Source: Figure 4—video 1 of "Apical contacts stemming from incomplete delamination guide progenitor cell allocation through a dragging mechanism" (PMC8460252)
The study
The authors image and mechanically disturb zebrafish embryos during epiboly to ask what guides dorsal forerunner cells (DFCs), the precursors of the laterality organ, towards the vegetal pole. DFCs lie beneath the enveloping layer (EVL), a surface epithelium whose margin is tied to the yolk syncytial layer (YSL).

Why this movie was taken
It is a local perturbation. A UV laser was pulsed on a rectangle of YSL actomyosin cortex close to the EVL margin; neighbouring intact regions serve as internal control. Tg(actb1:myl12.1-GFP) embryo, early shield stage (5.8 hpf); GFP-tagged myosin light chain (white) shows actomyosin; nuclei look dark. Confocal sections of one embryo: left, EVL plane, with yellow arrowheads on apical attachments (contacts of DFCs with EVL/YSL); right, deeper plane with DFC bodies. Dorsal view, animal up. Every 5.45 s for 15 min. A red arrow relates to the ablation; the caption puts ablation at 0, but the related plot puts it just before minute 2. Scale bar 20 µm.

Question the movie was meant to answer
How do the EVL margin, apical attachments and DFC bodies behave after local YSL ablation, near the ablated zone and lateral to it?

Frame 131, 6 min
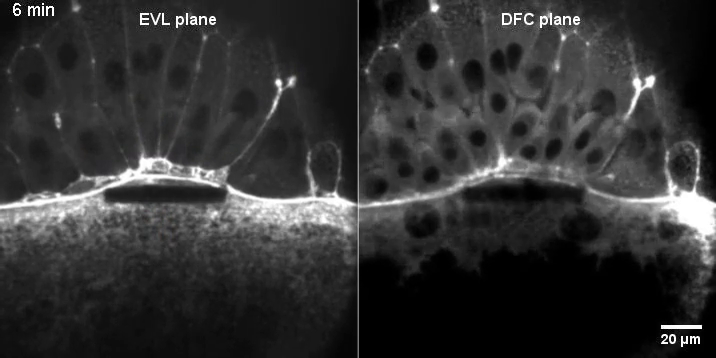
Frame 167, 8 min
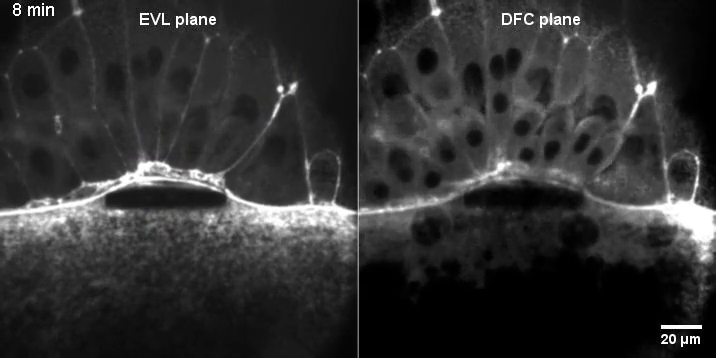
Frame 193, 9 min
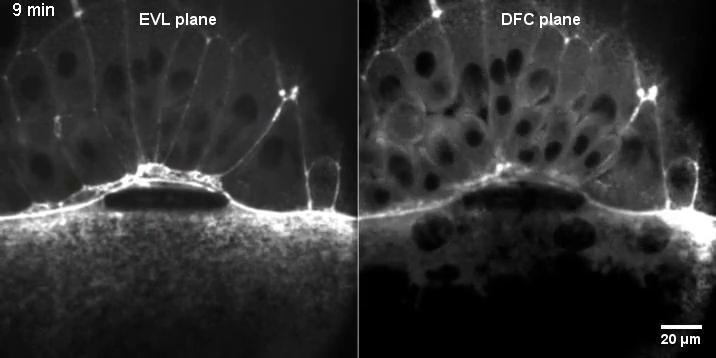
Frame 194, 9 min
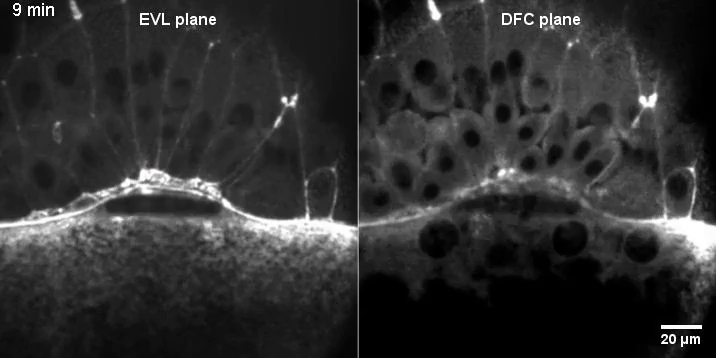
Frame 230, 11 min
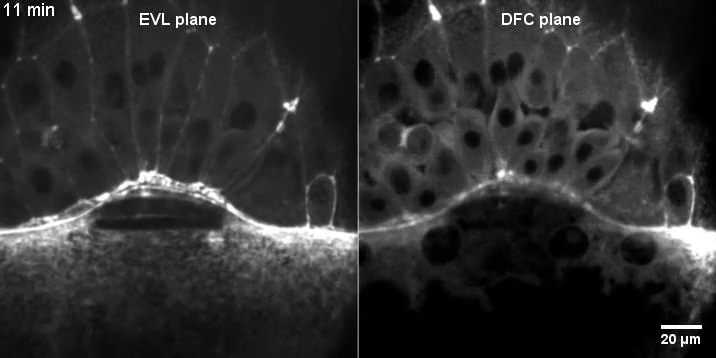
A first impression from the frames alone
The cell that divides lies directly beneath an isolated apical attachment, which dims and opens during rounding and re-brightens after division. Seen: the isolated myosin-rich rod is compact and bright until about frame 138. It becomes paler and oval or ragged around frames 146-227, and is a brighter spot again by about frames 259-284. In the deeper plane, a cell at nearly the same planar position rounds (about frames 170-203), shows a myosin band between daughters (about frames 219-235), and leaves two rounded cells. The attachment never vanishes and one daughter stays beneath it. Inference: the dividing cell may be a DFC that relaxes its constricted apex during mitosis, keeps the EVL contact and passes it to one or both daughters. Attachments would then persist through division rather than being lost, and division could yield bodies without their own anchor. The notes left the identity of this cell open; the co-location is new evidence for DFC identity.

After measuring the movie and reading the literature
Dividing cell's surface anchor opens, then refills
In the one case that could be followed (1 cell, 1 fish embryo), a cell lying under a tight myosin-rich anchor to the surface layer began to divide just as the anchor emptied into an open ring, and the ring, which ended up over one of the two daughters, later filled with myosin again.

This rests on one cell in one embryo, with no z-stack, no lineage marker and no unablated repeat; those tests cannot be run on the files available.

Dorsal forerunner cells leave the fish embryo's surface layer but keep a small, constricted, myosin-rich contact with it. This movie, made to test pulling by the yolk, happens to include a cell dividing beneath one such contact, away from the cut.

The observation is real. The contact is a solid rod with a nucleus beside it in the deeper plane from the start. At about 7.5 min that nucleus loses its dark outline within two or three images, as expected at nuclear envelope breakdown. Over the surrounding minute the rod's peak falls from 138 to 94 and its integrated signal halves, while one attachment on the opposite flank stays flat. The middle empties, leaving a rim. The outline grows from 7.6 by 2.5 µm to 10.2 by 3.2 µm before the movie's only refocus, and to about 12 by 4.5 µm in late cytokinesis.

The furrow appears at frames 212-215 beside the ring, touching only the bright spot at its animal end. The ring overlies the right daughter. From about 13.2 min myosin refills inside the ring while the furrow's remnant fades elsewhere; the integrated signal reaches three times its minimum.

Several measurements limit this. More than half of the peak loss came slowly before nuclear breakdown and is unexplained. The peak barely recovers and the outline does not shorten, so the ring refills but is not shown to tighten. The control also dips after the refocus and rises in the last minute, so only the main refilling, which occurred while the control fell, is secure. General fading of 8-14% accompanies the fast step.

That ring and cell are continuous, that the cell is a DFC, that the left daughter lacks a contact and that mitosis causes the opening are inferences. The authors' arrowhead on this rod supports DFC identity. The bright spot may be an EVL vertex, and tension from the ablation may contribute. None of four other movies showed an attached cell recognisably dividing.

The source paper says divisions add detached DFCs and plots division counts, but uses this movie only for position. Apical relaxation on mitotic entry is reported in Drosophila (Ko et al. 2020, read only as cited in PMC10570144), while neuroepithelium does the reverse. Unequal inheritance of an apical domain is known in mouse blastomeres. What is left as new is a single, well-timed case of a known kind: how one anchored cell might yield one anchored and one free sister.

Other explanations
1. Focus artefact (about 6%). For: jump at frames 193-194, drifting deep plane, and the control partly follows the late fall and rise. Against: hollowing is clear by frame 176, the rim stays sharp, control flat during the fast step, main refilling occurs while the control falls.

2. Bleaching or general fading (about 3% for the fast step; may explain part of the slow decline). For: EVL cytoplasm fades 8-14% across the step. Against: peak falls about a third and integral half; signal later returns.

3. Attachment belongs to a neighbouring DFC or EVL junctions only (about 10%). For: no z-stack; the punctum sits on an EVL junction and persists. Against: timing matches this cell's nuclear loss, furrow and exit.

4. Final patch is midbody or furrow myosin (about 10% for the refilling part). For: it follows cytokinesis; the peak does not recover. Against: furrow remnant fades at x about 45 while the patch fills at x about 55, inside the ring.

5. YSL ablation alone (about 6%). For: slow dimming follows the cut. Against: opening begins about 6 min after it, and the flank control does not open. A contribution from tension is not excluded.

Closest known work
Nearest opened paper on DFCs: PMC8460252 (source), division adds detached DFCs; same cells and same consequence. Left as new: the time course of one attachment through mitosis, and its lying over one daughter.

Nearest opened paper on mitosis and apical constriction: PMC10570144 (keyword passages). It reports the opposite in mouse and chick neuroepithelium (myosin enrichment and constriction in mitosis), and cites Ko, Kalakuntla and Martin 2020 (Mol Biol Cell; not opened) for apicomedial myosin loss and apical expansion on mitotic entry in Drosophila. That is the same kind of event; it differs in organism and in being a nearly delaminated cell with a focal contact.

PMC5300053 (opened, keyword passages): in mouse 8-cell blastomeres the apical domain goes mostly to one daughter; same logic, different cell.

PMC12148018 (opened, keyword passages): mitoses in Kupffer's vesicle; no passage found on apical attachments.

Abstract only: PMC3866089 (hepatocytes segregate apical domain asymmetrically), PMC4359025 (Ect2/Pbl remodels cortical myosin at mitotic entry; a possible mechanism, untested here).

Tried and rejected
Fixed-threshold area did not show opening (the bright rod blooms); half-of-local-maximum length and width, and a kymograph, were used instead. 'Retightens' was dropped because the outline did not shorten. A centroid tracker was pulled by the overlay and furrow, so interpolated boxes were used. The control's first ~1.3 min is unusable while its tracker settled. Lengths and medial values before 4 min are affected by overlay and saturation; length in the last window by a bright neighbouring structure. Nuclear contrast after frame 194 is not interpreted (box crosses intercellular gaps). No second attached DFC division was recognised in this movie or four others. Ten searches returned no such sequence in DFCs.

